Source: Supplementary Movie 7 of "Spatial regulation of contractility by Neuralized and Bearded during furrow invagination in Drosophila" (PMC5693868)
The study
The authors film living Drosophila embryos during gastrulation, when ventral (mesoderm) cells constrict apically and form a furrow. They test what the E3 ubiquitin ligase Neuralized and its inhibitors, the Bearded (Brd) family proteins, which are normally expressed only in the ectoderm, do in this process.

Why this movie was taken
To compare the ectoderm of a wild-type embryo (left) and a Brd mutant embryo (right, homozygous for two deletions removing all eight Brd family genes). Top panels: MyoII-GFP alone (white), reporting myosin II. Bottom panels: merge of MyoII-GFP (green) and Gap43-Cherry, a membrane marker (red). Spinning-disk confocal imaging at 22 °C. The printed clock is in minutes, from -10 to 70; t=0 is the onset of apical constriction in ventral cells. Frames are about 12 s apart. In the related figure the ventral furrow lies to the right in wild type; the same orientation is likely here but not stated. No scale bar.

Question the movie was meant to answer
How do the amount and position of myosin II, and the shape of ectoderm cells, compare over time between wild-type and Brd mutant embryos?

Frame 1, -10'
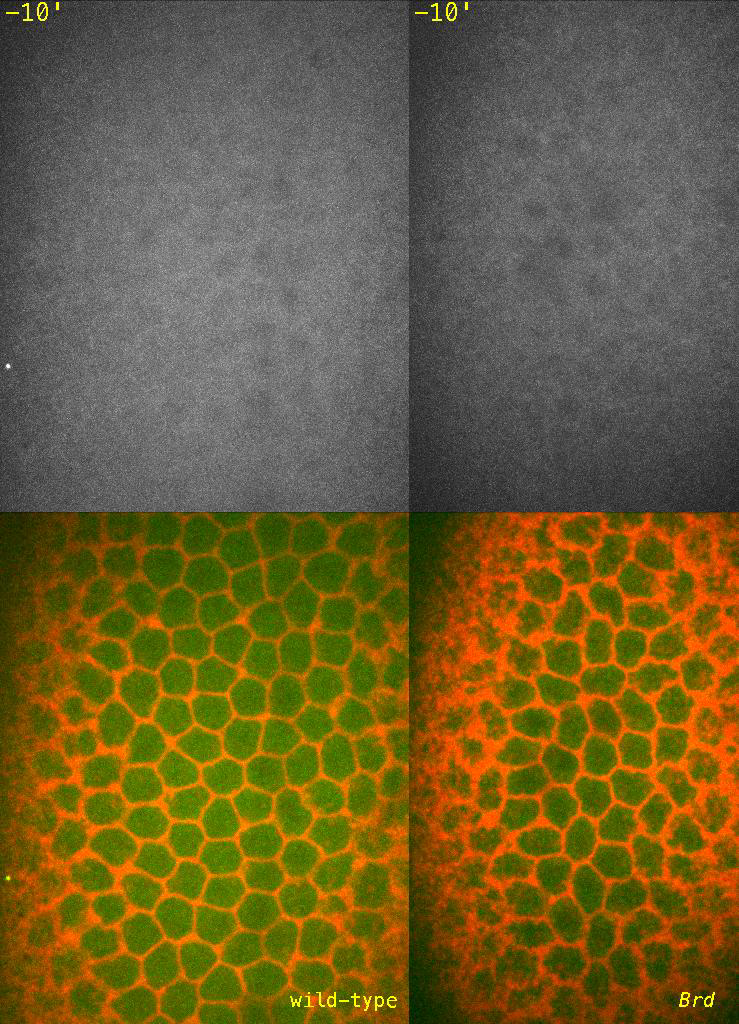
These are ectoderm cells of the early Drosophila embryo, about ten minutes before ventral mesoderm cells begin constricting, probably as cellularization finishes. Each cell has an apical actin cortex on which non-muscle myosin II can assemble and pull. Medial-apical myosin tends to shrink the cell surface, while junctional myosin shortens particular contacts. In normal gastrulation, mesoderm cells build strong medial myosin and fold inward, while the ectoderm stays more compliant, is stretched, and later elongates the germband by using planar-polarized junctional myosin to exchange neighbours. Brd proteins are present only in the ectoderm, where they inhibit the E3 ligase Neuralized. Removing all eight genes should release Neuralized there, and the movie asks whether that alters ectodermal myosin and cell shape.

For now neither genotype shows contractile polarity: MyoII-GFP is a diffuse haze, with no medial foci or junctional cables, so most myosin in this plane is probably unassembled and cytoplasmic. Gap43-Cherry outlines closely packed polygonal cells in both embryos. Mutant outlines look thicker and more irregular, with mottled membrane toward the flanks, but this probably reflects a more apical optical section grazing folded, microvillar surface, so it is not yet evidence of a mutant phenotype.

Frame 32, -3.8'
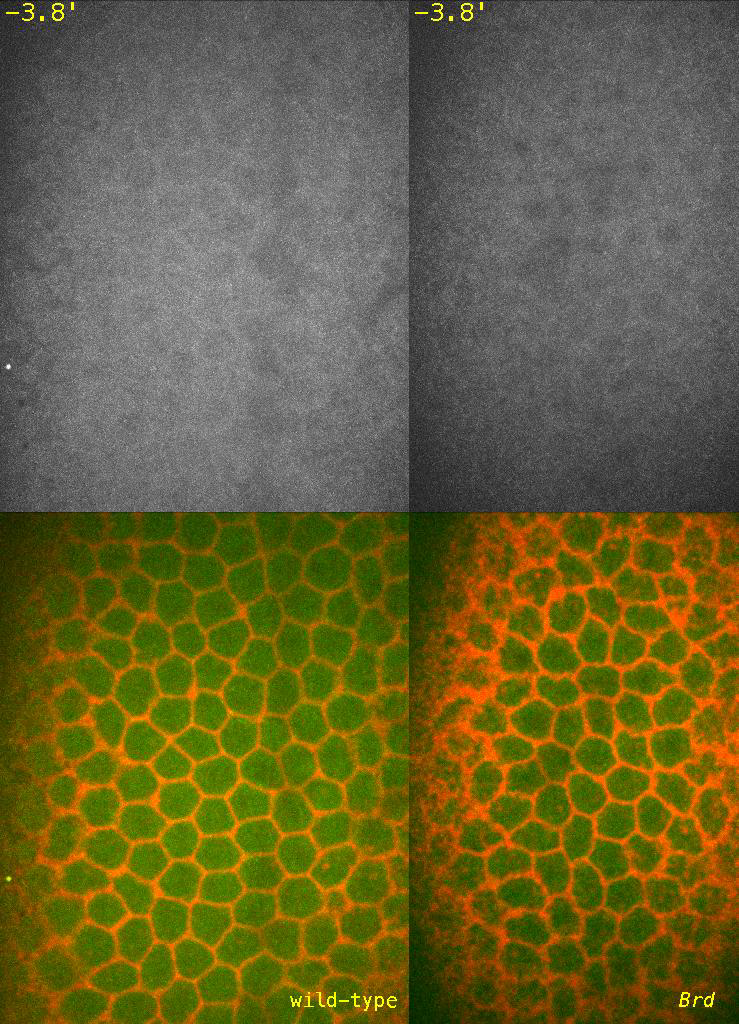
The ectoderm in both genotypes is still mechanically quiet. Over six minutes MyoII-GFP stays a diffuse haze, with no medial foci or junctional cables, and the cells keep their packed polygonal shapes without clear constriction, directed stretching or neighbour exchange. Losing the Brd genes has therefore not produced visible myosin assembly in this plane so far. Either Neuralized activity is still too low, or the upstream signals that recruit myosin to the cortex have not begun; these frames cannot separate the two.

The gradual change is in the membrane. Gap43-Cherry outlines become somewhat thinner and straighter in the mutant, and mottled membrane recedes at the flanks of both embryos. In other work, cellularizing cells use up folded, microvillar surface as their lateral membranes lengthen, which could smooth the apices this way. A small drift of the focal plane deeper would look the same. Since both embryos change alike, this supports reading the mutant's initially ragged outlines as non-specific.

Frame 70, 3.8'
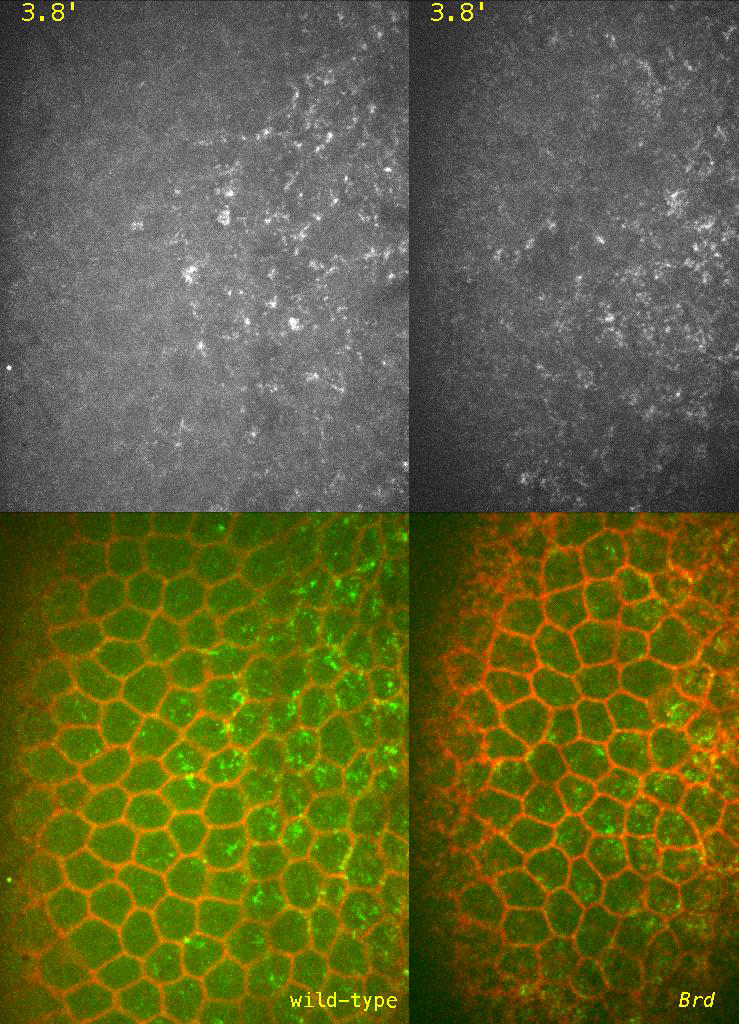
Ectoderm cells in both embryos have begun assembling myosin at the apical cortex. MyoII-GFP changes from haze to sparse specks around t=0, then to many foci by about 2.6 minutes. Most foci sit within cell apices as medial clusters, with some along contacts. They are concentrated on the probable ventral side and fade out across the ectoderm, reaching cells farther from that side with time.

Because wild type does this too, the trigger cannot require loss of Brd. It is probably a shared developmental signal that activates Rho1; in other work, Fog and its receptors do this in early embryos. Wild-type foci appear larger and brighter, while mutant foci appear finer and more scattered, so there is no clear myosin excess yet, though differing background makes intensities hard to compare.

Apices are not obviously shrinking, so this myosin is probably still too weak or transient to deform cells. Mutant outlines continue to thin and straighten, further weakening the case for an initial shape defect.

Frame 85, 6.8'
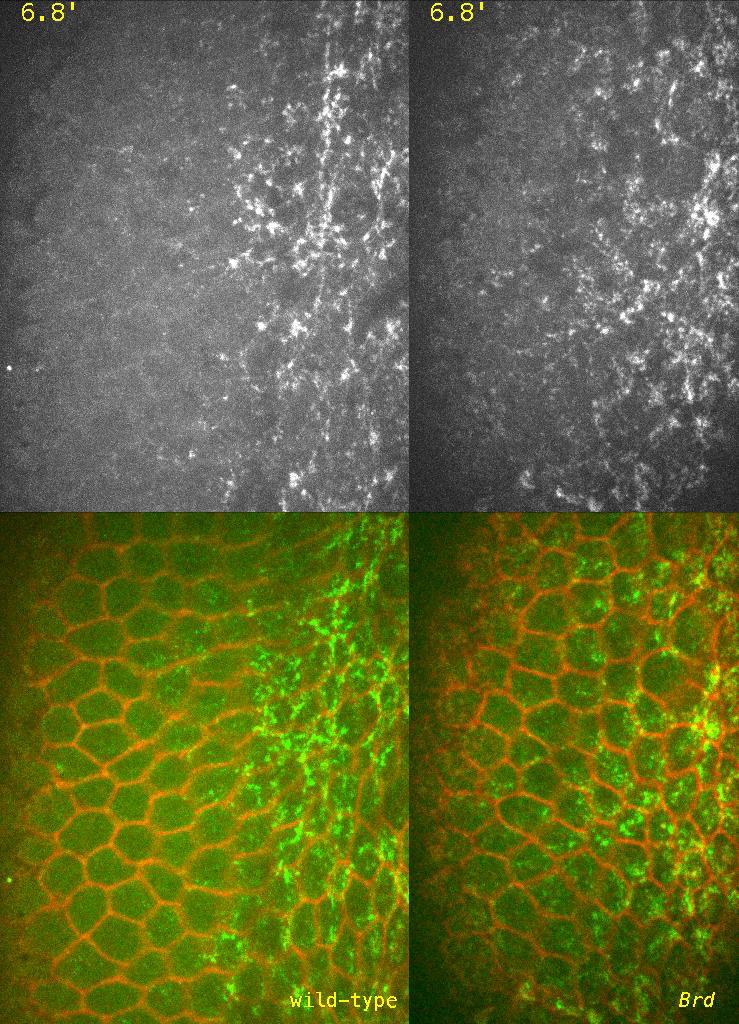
The wild-type tissue is now dividing mechanically into a contractile ventral zone and a yielding ectoderm. Myosin foci grow and join into a dense band with a fairly sharp dorsal limit, and by 6.4 to 6.8 minutes part of it aligns into lines running parallel to the presumed furrow. Cells beside the band, which carry little assembled myosin, shift ventrally and elongate toward it, as expected if they are being pulled. The most ventral cells are narrow across the band, so they are probably mesoderm or its margin; my earlier note may have assigned too many wild-type foci to ectoderm.

In the mutant, myosin also strengthens, but as medial clusters scattered through many apices in a broader, graded zone. Apices crowd at its ventral edge, yet most cells farther out stay polygonal, with only modest stretching. Released Neuralized could be sustaining medial myosin there and making these cells resist the pull, but a weaker ventral pull or a different viewing angle could also explain the difference.

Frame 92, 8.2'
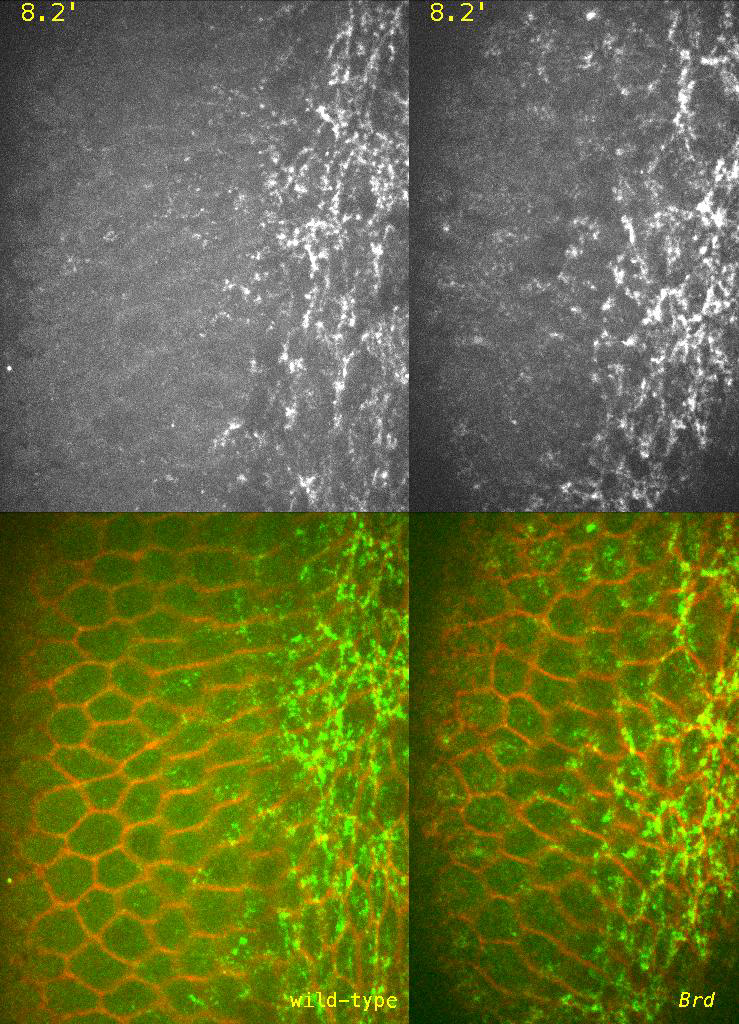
The ventral contractile zone is now pulling in both embryos, and the mutant ectoderm has begun to yield as well. In wild type, the myosin band moves ventrally and condenses into near-continuous strands parallel to the presumed furrow, spanning several narrow cells. In other work, mesodermal myosin links across junctions into such a network, with tension highest along the embryo's long axis. The neighbouring ectoderm cells stretch further toward it and carry only small foci, while cells farther dorsally stay polygonal.

In the mutant, scattered ventral clusters join into a bright meshwork with its own aligned strands, mostly between 7.2 and 7.8 minutes. Cells beside it shift ventrally and many elongate toward it, which weakens my earlier suggestion that they resist the pull; a later or weaker ventral pull fits better. Fine medial clusters do persist in many of these cells, more widely than in wild type, so released Neuralized may still be adding myosin there, but so far not enough to prevent stretching.

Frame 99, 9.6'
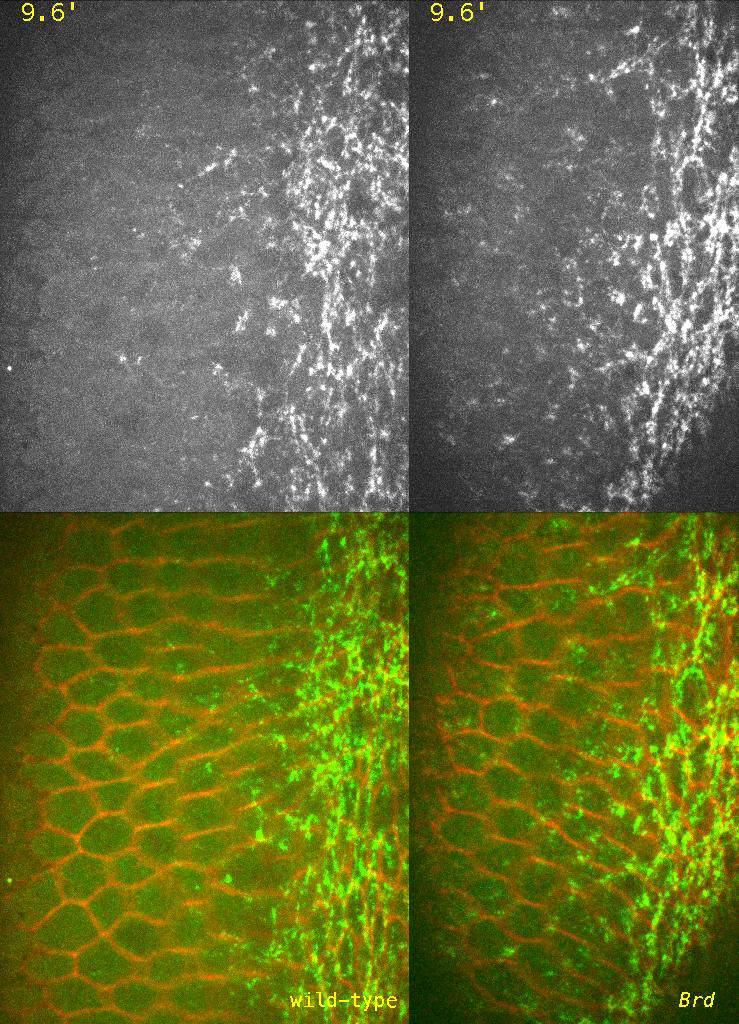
The mutant ventral tissue is now organizing its contraction much as wild type did. Between about 8.8 and 9.6 minutes its open myosin meshwork shifts ventrally and tightens into long strands parallel to the presumed furrow. The strands probably link contractile cells into one tensile sheet, although contraction is uneven: one large apex stays open, ringed by myosin. Cells behind the strands follow ventrally and elongate toward them. This favours a delayed rather than a lastingly weak pull, though the two embryos may be viewed at different angles.

Wild-type cells beside the band also stretch further, and several carry bright foci at the band's dorsal edge, while cells farther dorsally stay nearly free of assembled myosin. Mutant ectoderm cells instead show small medial clusters well away from the band, which appear, change shape and fade within a few frames. Such turnover suggests pulsed actomyosin, plausibly boosted by released Neuralized, but these cells still elongate, so any resistance remains too weak to stop the ventral pull.

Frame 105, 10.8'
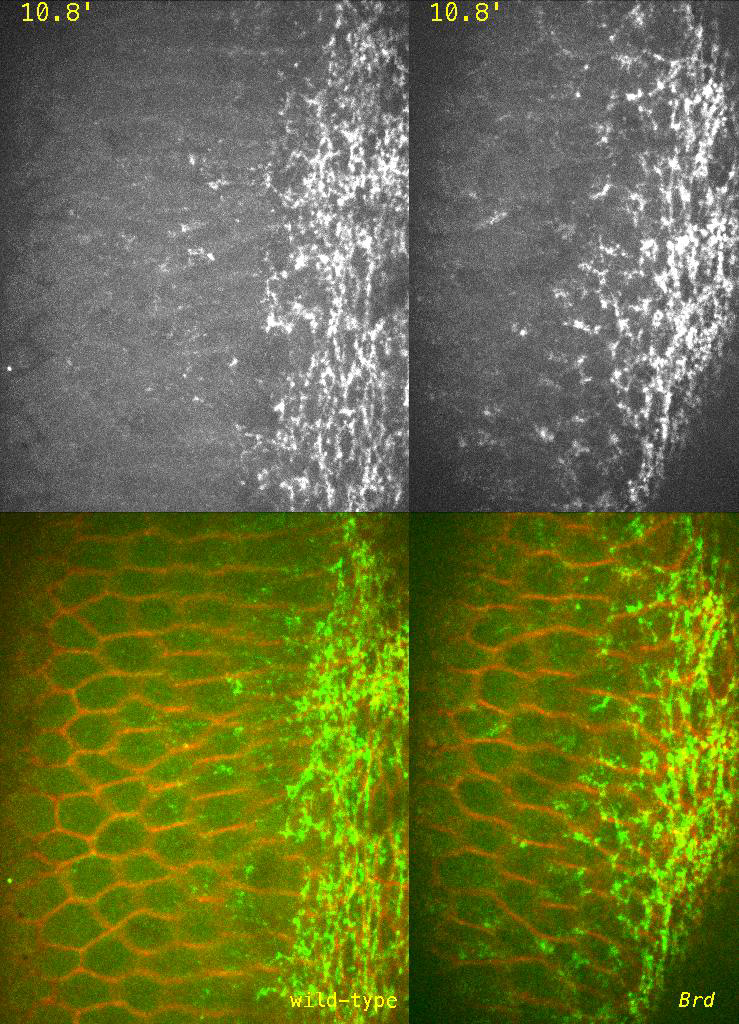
The mutant ventral sheet is closing its remaining gaps. The large apex that had stayed open within its myosin ring narrows between about 9.6 and 10.4 minutes and is no longer distinct by 10.8, as the surrounding strands pack into a dense, bright meshwork. That cell was probably a late constrictor, squeezed by neighbours as well as by its own myosin, or partly tilted out of view. In wild type, foci at the band's dorsal edge join a more continuous network, and neighbouring ectoderm cells remain drawn out toward it.

Mutant ectoderm cells next to the contractile zone carry bright, branched medial clusters, while many of the fainter clusters farther dorsally have faded. Wild-type cells keep a few transient foci too. Assembled myosin is therefore becoming concentrated ventrally in both genotypes, which weakens my earlier suggestion of a widespread boost from released Neuralized. Such a boost could still come later, and a deeper focal plane could hide faint apical clusters. Many mutant cells continue to elongate, so they still yield to the pull.

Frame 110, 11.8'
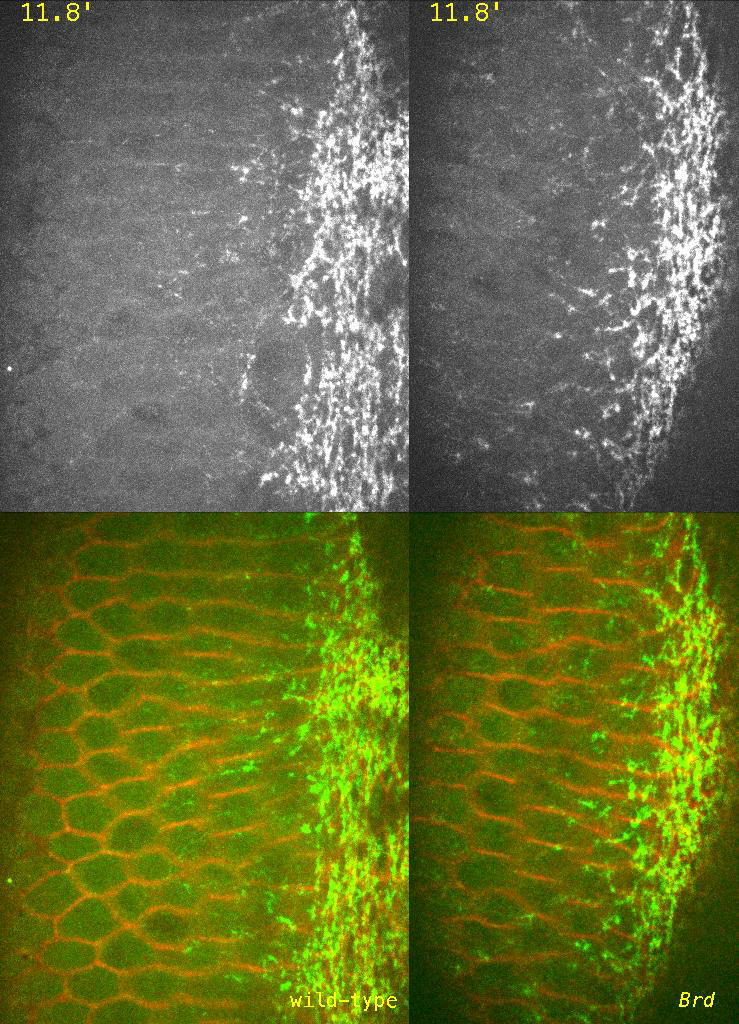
The mutant ventral sheet is still contracting. Its dorsal limit moves ventrally and the myosin meshwork packs into a narrower, denser band with strands parallel to the presumed furrow, so it now resembles the wild-type band. The band's edge advances faster than the polygonal cells behind it, so the cells between are drawn out and their lateral membranes form long lines pointing toward it. These cells carry branched, changing medial clusters, but still stretch, so any myosin added by released Neuralized has not yet outweighed the ventral pull.

In wild type, the band changes less in width, while dark gaps widen along its ventral side. The sheet may be starting to bend inward there, although curvature carrying it out of the focal plane looks the same. One broad cell at the band's dorsal edge stays open, with myosin along its border. It is probably a weakly contractile marginal cell held open by its neighbours' tension.

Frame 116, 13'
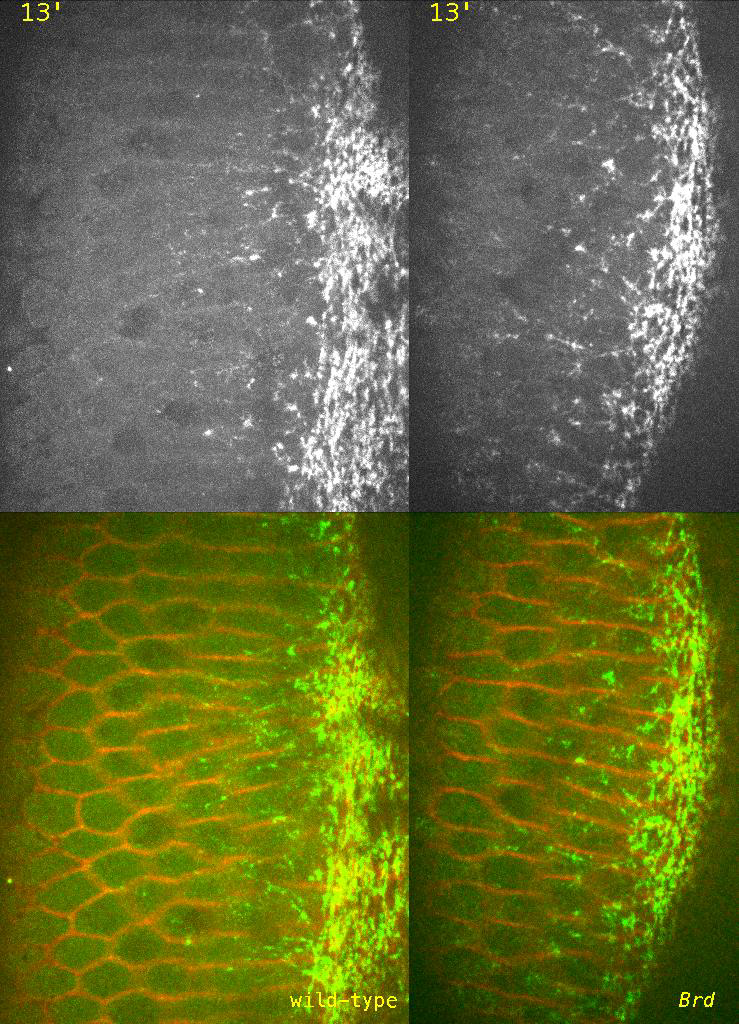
Both ectoderms are still being drawn toward the furrow, and the mutant sheet continues to tighten. Its myosin meshwork narrows into a denser band with strands parallel to the presumed furrow, while polygonal ectoderm cells shift ventrally behind it and the cells between stay stretched. Wild-type cells move the same way as their band's dorsal limit retreats ventrally and becomes more even.

Mutant ectoderm cells also pulse. In one stretched cell well away from the band, a loose medial cluster gathers around 12.4 minutes, compacts into a bright focus by 12.8, then shrinks by 13. This is probably Rho-driven assembly and coalescence followed by disassembly. The cell does not visibly round up or narrow, so the pulse probably cannot overcome the ventral pull. Wild-type cells near the band carry small foci too, so released Neuralized may be enlarging a normal activity.

The broad wild-type marginal cell loses its bright myosin border by about 12.4 minutes and is no longer distinct, so it was not stably held open as I suggested; whether it constricted or its border myosin disassembled is unclear.

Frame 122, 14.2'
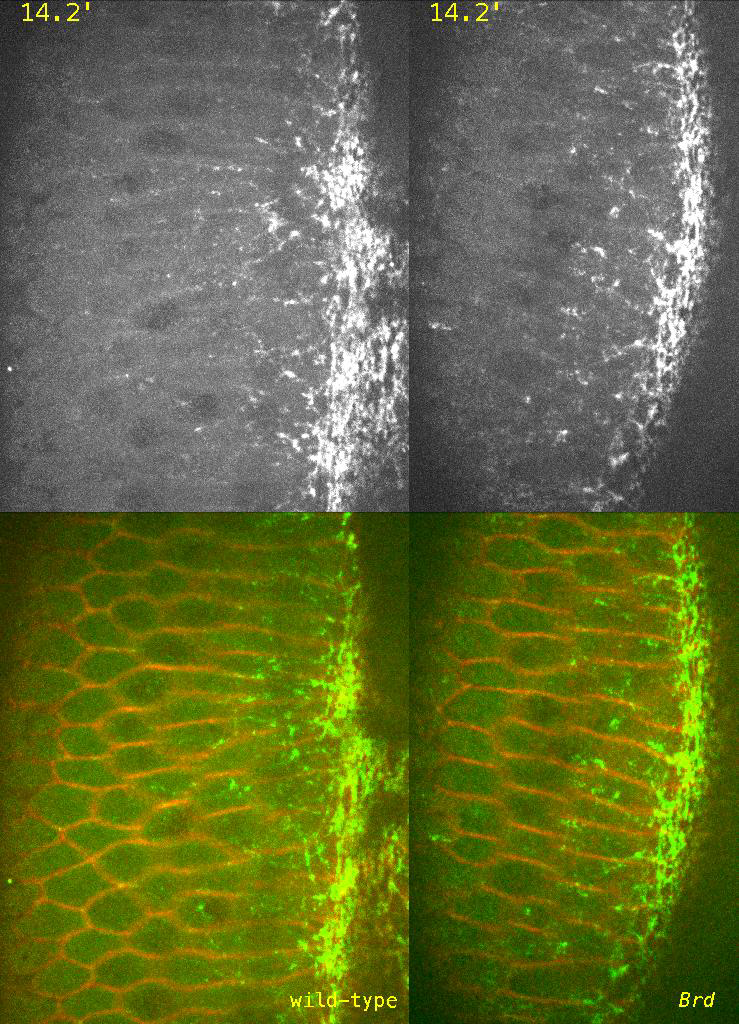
The contractile sheet in both embryos is now narrowing and probably starting to turn inward. In wild type, the dorsal limit of the myosin band keeps retreating ventrally, while its ventral side breaks up around widening dark gaps. That fits mesoderm apices sinking below the imaged plane as the furrow deepens, although embryo curvature or rotation could contribute. The mutant band thins steadily into a compact strip along the visible edge, so the mutant furrow is still closing. Ectoderm cells follow ventrally in both, their lateral membranes remaining drawn out toward the band.

Stretched cells near the band carry changing, branched medial clusters in both genotypes, so proximity to the furrow alone does not distinguish them. Farther dorsally they differ slightly: in a mutant cell well away from the band, a faint cluster appears around 13.4 minutes and is brighter by 14.2, where wild-type cells show only sparse specks. Released Neuralized may be permitting this ectopic medial assembly, but one cell is weak evidence, and the tissue still yields to the pull.

